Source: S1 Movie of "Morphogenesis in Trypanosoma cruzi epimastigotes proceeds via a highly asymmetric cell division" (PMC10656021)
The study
The authors examine how the epimastigote, the insect-resident form of this flagellated parasite, divides, using tagged marker proteins, measurements of fixed cells, expansion microscopy and live imaging.

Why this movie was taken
It is the live-imaging part. Y strain epimastigotes expressing Cas9 and T7 polymerase (the parental line for gene tagging, otherwise unmodified) were confined in agarose microwells of 50×50×6 µm, which hold the cells in a small volume without immobilising them. Wells that began with one cell were followed. Single panel showing one well; the rounded square outline is the well edge. Greyscale DIC, 20×/0.8 NA lens, no fluorescent marker is shown. Cells were kept in LDNT medium with reduced glutathione at 27°C. One image every 10 min for a run of 48 h; the file has 282 frames and no printed clock. Scale bar 20 µm.

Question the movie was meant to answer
When does a single confined cell divide, and when does each of its descendants divide in turn?

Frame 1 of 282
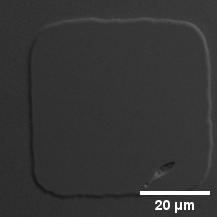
The system is one *Trypanosoma cruzi* epimastigote, the form that multiplies in the insect gut, here free to swim in a shallow agarose well. A subpellicular corset of microtubules holds its spindle shape. A single flagellum emerges from a pocket near the kinetoplast, the packed DNA of its one mitochondrion, and runs attached along part of the body before extending free to drive swimming. To divide, trypanosomatids must duplicate the basal body, flagellum, kinetoplast and nucleus, then cleave along the cell's long axis. Because these organisms inherit and build on existing structures, the two daughters need not be equivalent. Following one founder in a closed well therefore tests whether its descendants divide on the same schedule.

At the start, the founder lies near one corner as a slender cell, roughly 10–11 µm long in view, with one broad end and one drawn out to a thin process. It shows no cleavage furrow or second body, so cytokinesis is not evident. Its cell-cycle stage remains unknown, since DIC at this resolution does not show the nucleus, kinetoplast or flagellar number. I cannot assign the flagellar end confidently either. The rest of the well contains no other evident cell, so the lineage starts from one.

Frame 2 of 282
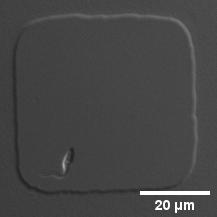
The founder is swimming, and its free flagellum is now resolved. Between two images 10 min apart it has crossed roughly 20 µm net relative to the well, though its path and speed in between are unknown. A thin, wavy filament about 7 µm long leaves one end of the roughly 8 µm body and bends sharply away from it. This marks that end as anterior. The tapered process in the first frame was therefore probably the flagellar end, and the 10–11 µm given earlier likely included part of the flagellum.

In trypanosomatids, dynein-driven sliding of the axonemal microtubules bends the flagellum, and waves usually running from tip to base pull the cell flagellum-first. One still cannot show the wave direction here. Only one flagellum is evident, which would fit a cell early in its cycle, but a short new flagellum could be hidden in the pocket or against the body. No cleavage furrow is visible, and the founder remains one cell.

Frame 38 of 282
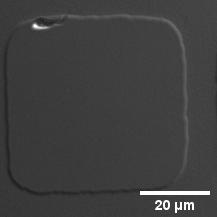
The founder is still in the growth and duplication part of its cycle. Six more hours have passed, to about 6 h 10 min into the run, without a cleavage furrow or a second cell. It keeps crossing the well and pointing its flagellum in different directions, so confinement has not stopped motility. The body now looks stouter, roughly 3 µm across against about 2 µm early on, with little obvious change in length. That would fit growth, probably while organelles are being copied, but rotation about the long axis and DIC shading that varies with orientation could account for part of it.

Only one flagellum is evident where the anterior end is clear; now that end lies against the well wall and cannot be checked. A short new flagellum could still be hidden. Epimastigote cycles commonly take about a day or longer in culture, so this delay need not mean arrest, especially as the founder's starting stage is unknown.

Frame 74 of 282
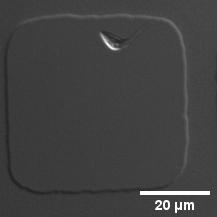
The founder is still between divisions about 12 h 10 min into the run: no second body, cleavage furrow or clearly separate second flagellum appears in this six-hour stretch. It keeps swimming around the well, so its flagellar motor and energy supply still work.

Growth is now well supported. Taken over many orientations, the founder's silhouette has risen steadily, from about 27 µm² three hours into the run to 33 µm² at six to seven hours and 39 µm² now, and the body has thickened by nearly 1 µm. A trend that steady is unlikely to come from rotation or shading, and fits a cell enlarging before it splits. The posterior and middle of the body now look granular. In epimastigotes, reservosomes, which store endocytosed protein and lipid, crowd the posterior, so some granules may be these, though DIC cannot identify them.

A single thin flagellum extends roughly 7 µm beyond the tapered anterior end. A short new flagellum, or two lying together, could escape this resolution, so organelle duplication may already be under way unseen.

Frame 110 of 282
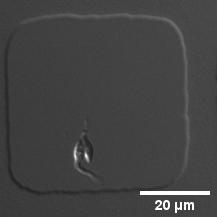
The founder has completed its first division, by 15 h, and its two daughters now meet and part as separate cells. At 14 h 10–14 h 20 min a short second flagellum appears beside the long one on a compact, rounded body. By 14 h 40 min two lobes carry flagella pointing in opposite directions, and at 15 h two cells lie about 32 µm apart with nothing visible between them. From visible second flagellum to release took about 50 min. In trypanosomatids the furrow usually runs from between the flagella toward the posterior, and late daughters swing apart while still joined there, which fits the opposed flagella just before release.

The daughters look unequal at first: one silhouette is near 29 µm² and the other near 20 µm², and an unequal pair recurs at 16 h 20 min, though tilt affects both.

They touch in 15 of the 16 images from 15 h 10 min to 17 h 40 min, often end to end at their posteriors, yet are clearly apart at 16 h 20 min, 17 h 50 min and 18 h. The antiparallel bodies now are therefore touching sisters, not an undivided cell. Such frequent reunion could mean sticky posterior ends or a fine tether that DIC cannot show; that is a guess.

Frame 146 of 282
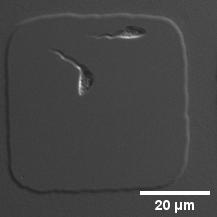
The two daughters are now independent, motile cells in a new growth phase. From 18 h 20 min to 24 h 10 min they touch in only about 9 of 36 images, against nearly every image in the first hours after release. Whatever kept bringing the young sisters together, adhesion, a fine tether or chance, has weakened. When they do meet it can still be end to end, so that arrangement alone does not show a division.

Each daughter has one evident flagellum, now about 8–10 µm free, on a body about 8–9 µm long. Their combined silhouette, about 48 µm² when they first came apart, now exceeds 70 µm², so both are probably building up mass for their own divisions; tilt and flagellar position blur the exact figure. The flagellum that looked shorter at 18 h may have been foreshortened or out of focus, or may have kept growing.

The cells swim across the well between images and look alike, so the sisters cannot be followed individually, and the old- and new-flagellum heirs remain unassigned. Neither shows a furrow or second flagellum by 24 h 10 min, about nine hours after release.

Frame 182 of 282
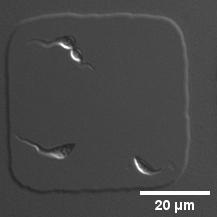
Both daughters have gone through their second round of cleavage, about four hours out of step. One rounds up and shows two lobes by 25 h 30–25 h 40 min, with two flagella pointing the same way at 25 h 50 min. At 26 h 20 min there are three cells: one small free body, and two touching end to end. Cleavage again took about 50 min, and this daughter divided 11 h 20 min after its own release at 15 h. By 28 h the three are well dispersed, two small ones near 22 µm² and one about twice that, which is probably the undivided sister.

That sister is two-lobed with two flagella at 29 h 20 min. By 30 h its halves are distinct, and now there are four bodies: two independent cells, and a pair meeting at their posterior ends with flagella pointing outward. The pair is probably in late cytokinesis, its short bodies, 5–6 µm each, having just shared one cell's volume. Touching, released sisters would look the same.

One free flagellum of the pair looks nearly twice the other's length, perhaps old versus new, though focus contributes. In *T. brucei* the old-flagellum daughter usually divides first (PMC8797261). Unequal inheritance could likewise set the delay here, but this movie cannot show which sister holds which flagellum.

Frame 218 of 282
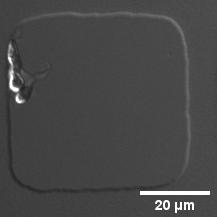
The second round is complete, and the lineage is four free cells in a new growth phase. By 30 h 40 min gaps separate all four bodies, and at 31 h and 31 h 30 min they are widely dispersed. The slower sister's daughters were therefore released within about 80 min of its first two-lobed image, close to the pace of the earlier divisions.

End-to-end pairs keep recurring, for example at 31 h 50 min and 32 h 40–50 min, and sometimes a third cell joins. Four cells are again well apart at 34 h 40 min and 34 h 50 min, so these are meetings between already separate cells. Posterior contact seems common among these epimastigotes and cannot by itself be read as an unfinished division.

The smallest cells have filled out, from silhouettes of about 18 µm² at 31 h to about 23 µm² or more at 34 h 40 min, as expected of growing daughters, though tilt matters. None shows a furrow or clear second flagellum by 36 h, so a third round is not evident. Now all the cells are crowded against one wall, too overlapped to count. They were dispersed ten minutes earlier apart from one touching pair, so this is contact; the rounded lobes may be foreshortened cells.

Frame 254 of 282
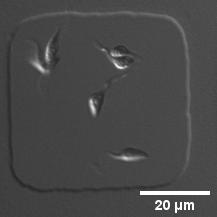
The lineage has entered its third round, again out of step. The crowd breaks up, and at 36 h 50 min a rounded, two-lobed body with two flagella accompanies three free cells. At 37 h 40 min five cells are dispersed, so one granddaughter has divided, about 50 min after its lobes were clear. This release follows the one at 26 h 20 min by 11 h 20 min, the same interval that separated that one from the founder's split at 15 h. If all three lie on one branch, its cycle is very regular, but parentage cannot be traced.

Two more of the five then begin cleaving almost together. At 40 h one carries two flagella splayed from the same end, and by 40 h 20 min two bodies show a cleft. From about 41 h three single cells accompany two paired units: a compact side-by-side pair, and an angular V pair whose arms often tilt out of focus. That makes seven bodies when they are spread out, as at 41 h 50 min; six are clear now, with the seventh probably overlapped or out of focus.

Both units recur for more than an hour while the other cells mix, so a remaining bridge is more likely than chance contact, although meeting cells can look alike. They are already slower to part than the earlier divisions.

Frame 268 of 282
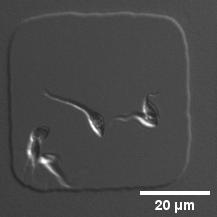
Two members of the lineage are still held in third-round cytokinesis. The compact double body with two flagella appears in nearly every image up to 44 h, at different places in the well, which favours a physical link over repeated chance contact, although its identity between images is inferred. By 44 h 20–44 h 30 min two tapered bodies form a V, meeting posteriorly with their flagellated ends splayed. That fits a furrow that has advanced from the anterior, leaving a posterior bridge.

The second unit, an angular pair with one arm usually out of focus, also recurs throughout, most clearly at 42 h 50 min and 43 h 30–43 h 50 min. With three single cells this makes seven bodies, countable from 42 h 50 min to 43 h 50 min; crowding hides the exact number now, and no new release is evident. The two cleavages were visible by about 40 h, so they have lasted some four hours, against 50–80 min for the earlier divisions. Slowing in an ageing, imaged well is one possible cause.

One free cell carries a process of about 13–14 µm, far longer than either splayed flagellum. It is perhaps an older, fully grown flagellum, though the measure probably includes some tapered anterior body.

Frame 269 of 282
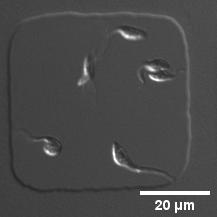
The probable dividing pair has stayed together while its daughters' flagellated ends have swung further apart. At 44 h 40 min two bodies of about 7–8 µm lie side by side, nearly antiparallel, with flagella leaving opposite ends, close to where the V stood ten minutes earlier. If this is the same pair, it passed from V to antiparallel while joined posteriorly. Its persistence while the other cells scattered favours a remaining bridge, though touching sisters are not excluded.

The crowded cells have dispersed, so theirs was only contact. Six outlines are clear, but one, blurred and angular, is probably the second, V-shaped pair seen edge-on, which would make seven bodies; no new release is evident. The long process recurs at about 15 µm, so it belongs to the cell rather than to focus; a bright point along it may mark where the tapered anterior ends, leaving perhaps 10–11 µm of free flagellum. Another cell is compact and rounded but shows one flagellum; curling or tilt could explain this, so I would not call it dividing.

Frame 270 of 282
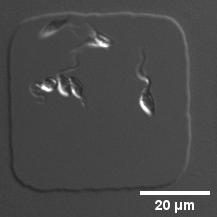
The probable dividing pair still has not released its daughters at 44 h 50 min. Two tapered bodies about 6–7 µm long lie side by side, a few micrometres apart, with flagella leaving opposite ends, now some 25 µm from where the pair lay ten minutes earlier. If these are the same cells, travelling that far in register favours a posterior bridge over chance contact, although a third cell now touches them and identities are inferred.

The second dividing unit is in focus for once: a compact body with a lengthwise cleft and two processes splayed from the same end. It is probably the angular pair that was blurred ten minutes ago and has recurred since about 41 h, so it is an old, unfinished cleavage rather than a new one. Two overlapping cells would look similar. Counted as two, it brings the lineage to seven.

The long-process cell again has a bright point about 10 µm from each end, supporting a tapered anterior followed by roughly 10 µm of free flagellum, here bent into a wave.

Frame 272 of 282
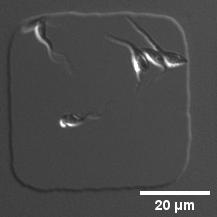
The probable third-round pair still shows no clear release of its daughters at 45 h 10 min. Ten minutes earlier two rounded bodies lay in contact with processes leaving in different directions. Now adjacent bodies in the crowd near one wall carry processes leaving opposite sides. Both fit late daughters held by a posterior bridge while their flagella pull apart, but other cells lie against them, so I cannot be sure which two are sisters, or that touching alone does not hold them.

The V-shaped unit is probably the angular body near the opposite corner, one arm blurred and the other drawn out with its flagellum, which would mean that this pair has not parted either. Away from both, a lone compact body about 7 µm long has a lengthwise cleft, one clear process and a fainter line beyond it at the same end. It could be another cell starting to cleave, but surface relief in DIC or a foreshortened cell could produce the same look.

About six or seven bodies remain, so no new member is evident. A straight process of about 13 µm suggests the long-process cell has joined the crowd.

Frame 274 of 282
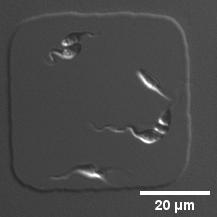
The lineage still holds a probable pair of late third-round sisters, with no clear release by 45 h 30 min. Two short bodies, about 5–6 µm each, lie against one another away from the crowd, with flagella leaving opposite ends. Ten minutes earlier a broad granular body carried processes at opposite ends. If this is the same pair, the sisters left the crowd together, some 25 µm in one interval, which favours a posterior bridge over jostling contact.

A second end-to-end arrangement is new: the cell with the long, wavy flagellum meets another tapered body posteriorly. Two bright cross-bands where they meet would also fit overlapping or folded cells, so I would not call it a division; separate cells in this well have often met this way.

Of the other two outlines, one is slender and single. The other is blurred and carries processes at both ends, as the V-shaped pair would if seen from the side. That gives six or seven bodies and no evident new member.

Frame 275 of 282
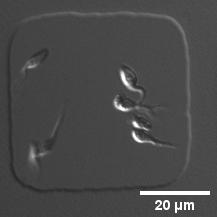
The late sisters have probably not separated, and no release is established at 45 h 40 min. Four bodies have gathered together, among them two short ones, about 5–6 µm each, lying parallel with their blunt ends facing the same way. These match the size of the pair seen ten minutes earlier and are its likeliest continuation, now swung side by side, although only one flagellum is clear and neighbouring cells could lie like this by chance. The end-to-end contact involving the long-flagellum cell has gone, which supports simple contact there.

A lone tapered cell, about 8–9 µm long, lies near where the pair was, but it is longer than either sister and is more simply one of the free cells; identities cannot be followed across ten minutes.

Elsewhere a blurred V with a straight process of about 11 µm is probably the angular pair again, one arm tilted out of focus. Counted as two, it makes seven bodies, the number already reached after the cleavages that began around 40 h, so no new member has appeared.

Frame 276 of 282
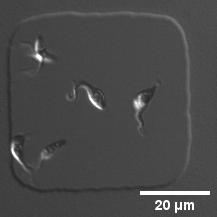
The lineage's probable late sisters still seem to be joined. At 45 h 50 min a broad, compact body, about 4 µm across, carries a process of about 7 µm at one end and a tapering one at nearly the opposite end. A similar unit appeared at 45 h 20 min, before the clearer end-to-end pair. A remaining posterior bridge would explain its return, but two overlapping cells or one folded cell would look much the same.

The gathering of ten minutes ago has dispersed, and no separate parallel pair remains, so those two short bodies probably form this compact unit.

A free cell bends a long process into a wave with a hooked tip, probably the long-flagellum cell still swimming. Elsewhere, crossed arms and processes around a bright centre are probably the V-shaped pair seen steeply tilted, since one tilted cell would not easily give two arms and several processes. With two more cells near one wall, the count is seven if both units are pairs, and no new member is established.

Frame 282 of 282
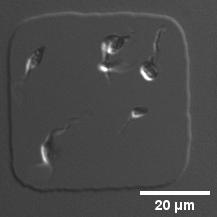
The probable late sisters stay joined for at least another 20 minutes, then may finally separate. At 46 h and again at 46 h 10 min two short bodies meet posteriorly with flagella pointing outward. From 46 h 20 min that arrangement is no longer clear, and small free cells appear; one now has a body of only about 5 µm with a thin flagellum. They could be new daughters awaiting regrowth, but tilt also shortens a body, and abscission was not seen. Their cleavage was visible by about 40 h, so it lasted around six hours. The V-shaped pair is still recognisable at 46 h 20 min.

A further member is probably cleaving. A clefted double body lies in mid-well at 46 h, two parallel bodies carry flagella pointing the same way at 46 h 20 min, and a broad two-lobed body is present at 46 h 40 min and now. Overlapping neighbours could look similar.

Eight bodies can be counted at 46 h and at 46 h 20 min. Six outlines are distinct at the end, but the lobed one and a blurred cross beside it could each be two cells. Eight is what three rounds from one founder would give, reached through third-round cleavages that began at about 37, 40 and perhaps 46 h, so the descendants have kept different schedules.

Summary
Epimastigotes divide by building a second flagellum beside the old one, then cleaving lengthwise between them. Here the founder swam and grew, its silhouette rising from about 27 to 39 µm², until a short second flagellum appeared at 14 h 10 min. By 14 h 40 min two lobes had opposed flagella, and at 15 h two cells lay about 32 µm apart. They then met repeatedly, often end to end. One daughter was two-lobed by 25 h 40 min and had divided by 26 h 20 min, giving three cells. Its sister was two-lobed at 29 h 20 min, and four cells were free by 30 h 40–31 h. One granddaughter divided between 36 h 50 min and 37 h 40 min, giving five dispersed cells. Two more began cleaving around 40 h, giving seven bodies, but as two paired units that stayed together for hours, one until about 46 h 10 min. Another cleavage probably began near 46 h. Eight bodies can be counted at 46 h and 46 h 20 min; the last frame shows six to eight. The cells kept swimming throughout. The nucleus and kinetoplast were not resolved, so their duplication is inferred.

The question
The movie answers this well for two rounds. First division: second flagellum at frame 86 (14 h 10 min), separation between frames 90 and 91 (15 h). Second round: one daughter divided by frame 159 (26 h 20 min), 11 h 20 min after release; its sister by frame 185 (30 h 40 min), about 15 h 40 min after release. Third round: a first granddaughter divided by frame 227 (37 h 40 min), two more were cleaving by frames 241–243 (40 h to 40 h 20 min), and another perhaps near frame 277 (46 h). The three earliest releases, at 15 h, 26 h 20 min and 37 h 40 min, are each 11 h 20 min apart, but parentage was lost as cells crossed the well between images, so third-round cycle lengths cannot be assigned to individuals.

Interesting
1. Cytokinesis took about 50–80 min in the first four divisions, but two cleavages visible from about 40 h stayed paired for hours, one for about six. Slowing from light exposure, spent medium or crowding is possible, as is a failed abscission. Confidence is moderate, since identities are inferred between images. A membrane or tubulin label, with fresh medium and dimmer light as controls, would test this.

2. The founder's daughters divided about four hours apart. In *T. brucei* the old-flagellum daughter usually divides first, with average division times differing by about an hour and a half (PMC8797261). Unequal inheritance could also act here, as could chance. The asynchrony is secure; its cause is a guess. A pulse label marking the old flagellum, followed through many lineages, would test it.

3. Newly released sisters kept meeting: they touched in 15 of 16 images after first coming apart, against 9 of 36 later, often at their posterior ends. Sticky posteriors or an unresolved tether could explain this. The contacts are clear, the cause is not. They also warn that an end-to-end pair in one image does not prove an unfinished division. Faster imaging with a membrane label would decide.

